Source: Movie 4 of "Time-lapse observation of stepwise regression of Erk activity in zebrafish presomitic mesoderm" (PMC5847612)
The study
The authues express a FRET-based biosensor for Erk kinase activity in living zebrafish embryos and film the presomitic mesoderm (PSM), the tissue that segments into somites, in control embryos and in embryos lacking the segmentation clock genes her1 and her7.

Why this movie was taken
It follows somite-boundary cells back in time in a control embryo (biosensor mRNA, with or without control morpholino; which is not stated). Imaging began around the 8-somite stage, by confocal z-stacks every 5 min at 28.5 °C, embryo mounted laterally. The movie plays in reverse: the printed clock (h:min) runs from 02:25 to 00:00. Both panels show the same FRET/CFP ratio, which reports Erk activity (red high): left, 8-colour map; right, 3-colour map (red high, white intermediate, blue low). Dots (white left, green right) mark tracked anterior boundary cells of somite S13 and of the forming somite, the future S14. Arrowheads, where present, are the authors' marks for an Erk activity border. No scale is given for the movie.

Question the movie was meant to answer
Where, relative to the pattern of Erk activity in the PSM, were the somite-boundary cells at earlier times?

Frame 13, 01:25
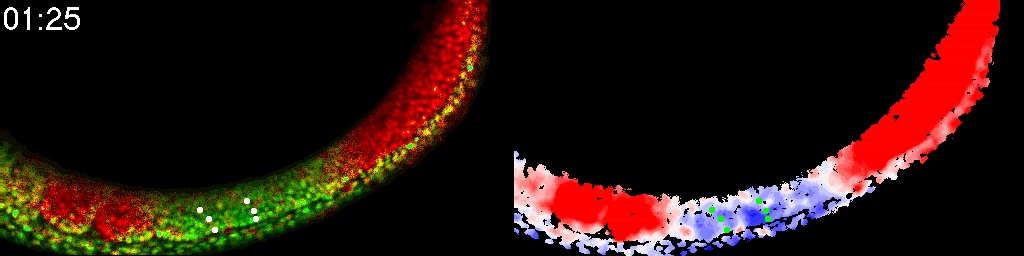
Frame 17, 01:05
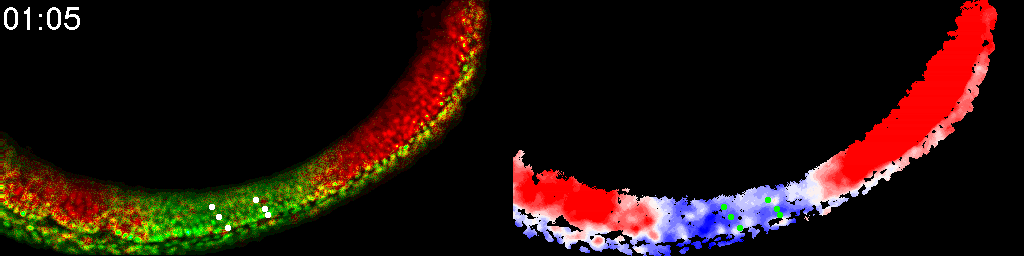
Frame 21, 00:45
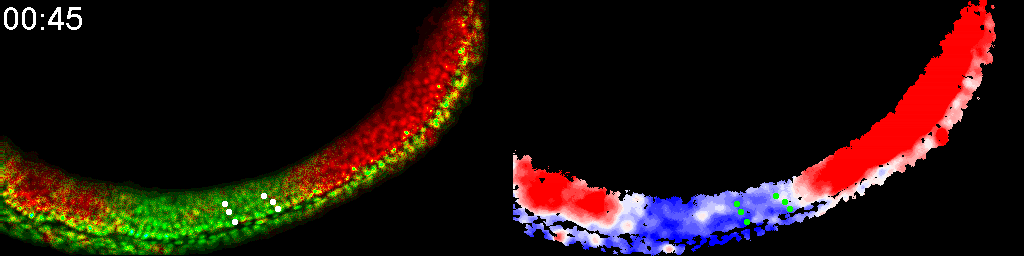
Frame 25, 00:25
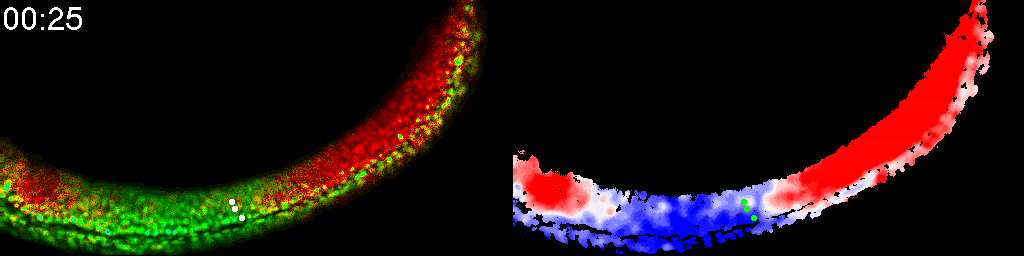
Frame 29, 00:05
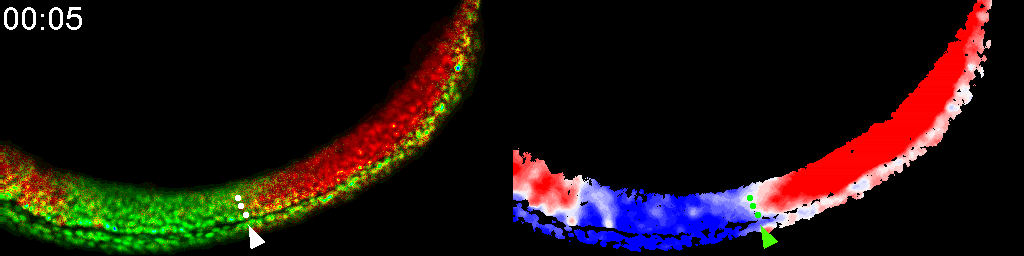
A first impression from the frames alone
The foot of the Erk border may retreat in bursts about one segmentation cycle apart, though the tissue average looks steady. Read by eye in the close-ups, in forward time, the outer pale margin stays a short distance behind the S13 cells from about 00:10 to 00:25. It then moves most of a somite length between 00:25 and 00:35. It stays close behind the S14 cells from 00:35 to about 01:00, moves clearly away between 01:00 and 01:10, then changes little until about 01:35. Two bursts about 35 min apart would suit clock-gated shutdown of a cell group, added to smooth Fgf withdrawal. Stepwise shifts are reported in other zebrafish embryos, so the new point is that the step may lie in the low-activity foot while the saturated zone retreats more smoothly. My notes found no clear staircase in the tissue average, so this needs measurement. Margin jitter and a threshold in the colour map could produce false steps.

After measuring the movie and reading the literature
Erk border retreat: no clear two-step foot
In this one zebrafish embryo the edge of the Erk-active tail tissue retreats at about 1.4 pixels a minute past the cells; one of two proposed lurches is visible but no larger than noise would give, the other is absent, and stepwise retreat is already the source paper's own claim.

Somites are cut from the presomitic mesoderm as a zone of Erk activity withdraws tailward. The first reader proposed that the faint front edge of this zone moves in two bursts about 35 min apart while the saturated zone behind slides smoothly.

The tests that matter came out against it. Neither burst (0 of 2) exceeds what steady retreat plus measured noise would give, and of 18 level-by-depth traces only one shows an unusually large 10-min shift, in the near-saturated zone rather than the foot. Clock gating could not be tested.

I recovered relative ratio from the three-colour panel, straightened the tissue and measured the border from the authors' tracked cells, whose rows keep a steady spacing of about 44 px. What is seen is this. In the outer half the white level lingers 15-19 px behind S13 at 15-25 min and is 42 px behind at 35 min, half a somite in 10 min. Then, instead of waiting beside S14, it travels 37 px between 35 and 60 min; from 60 to 70 min it keeps its average pace.

Over 5-95 min the border retreats at 1.3-1.55 px/min. Simulated steps of 0.4 somite were found in 93% of runs at whole-width noise but 40% at the noisier bands; steps of 0.2 somite would usually be missed. A full staircase is excluded, small steps are not. The contrast between foot and saturated zone fails: outer residuals are 3.4 and 3.2 px, and a jump near 19 px lies in the inner saturated edge.

Some measurements favour steps. The whole-width white contour is best fitted with steps at 35 and 65 min here, and at 40 and 65 min in the second control embryo, with p 0.07 and 0.09. Scattered traces give p 0.01-0.04, including clock-deficient ones, and the inner saturated jump beats constant speed before correction. With two control embryos and 5-min sampling I cannot call steady retreat proved.

Stepwise retreat is the headline of the source paper, which gives 30 min between shifts for this same recording. Its Methods select the isoline with the most variable velocity, which favours step-like traces; Fig S1 shows a smooth slope over about 110 µm. A smooth-gradient-plus-clock model is also in print.

Verdict: one visible but not significant fast phase; two-burst pattern and foot-versus-saturated contrast not supported; the general claim is already published. What is left, a gradient that widens and steepens in turn, rests on one embryo and a 0.06 test.

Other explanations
1. Small stepwise shift once per cycle on a smooth drift, as the source paper holds (about 20-25%). For: 35 and 65 min here and 40 and 65 min in Movie 3 in the whole-width v=0 line (2 of 2 control embryos; p 0.07 and 0.09). Against: neither reaches 0.05; not coherent across levels; only two intervals in all.

2. Foot bursts with a smooth saturated zone, as the first reader proposed (under 5%). For: outer 0-0.5 are fast near 25-40 min while outer 0.9 is slow at 25-35 min. Against: 0 of 2 bursts exceed noise; the only p<0.05 shift is outer 0.75; inner 0.75-0.9 jumps at 45-50 min.

3. Display or mask artefact as a contributor: three-colour clipping, uncertain margins, rising background. Against it as sole cause: the 25-35 min phase appears with three outer-band definitions. For: all times after 100 min.

4. Clock-gated shutdown of a cell group: untested. The paper says clock-deficient embryos also step, irregularly, so steps alone would not show it.

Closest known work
Nearest: PMC5847612 (source, opened). Same recording, border shifts 25-35 min apart. Left over: only the foot-versus-saturated contrast, which did not hold up here.

PMC6361423 (passages opened): bistable-Erk model in which continuous FGF movement plus clock gives stepwise shifts, irregular without the clock. Same smooth-plus-gated idea.

PMC6337290 (passages opened): Erk-FRET transgenic fish; stepwise border shift reported from a kymograph.

PMC10102234 (passages opened): simulates moving and stepwise dpErk borders.

PMC6063364 (passages opened): fixed-tissue ppERK; argues for spatial fold change over a fixed threshold.

PMC2680047 (listing only, not opened): mouse Sprouty4 cycles under the clock.

Recalled, not found by search: a 2023 Simsek et al. paper on periodic Erk inhibition by the zebrafish clock; a lead only.

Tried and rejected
Two-burst template: outer v=0 gives 2.37 px/min for 25-35 and 1.45 for 60-70 against a plateau mean of 1.17; at 0.25 the second is 0.78, below the plateau mean of 1.35. Inner v=0 is the exception, with 1.23 and 3.09 against 1.04, so it favours a burst at 60-70 min but not at 25-35, and in the wrong half; its largest shift has p 0.10. Sinusoids: best period scatters from 16 to 60 min. Outer-band definitions: the second fitted time moves between 50 and 90 min. Repeated frames: none, differences 6-9. Reference switch S13 to S14 at 35 min: offset 0.7 px. Lowest levels: too speckled. Not possible here: unsaturated ratio data, faster sampling, more embryos in a tissue frame.

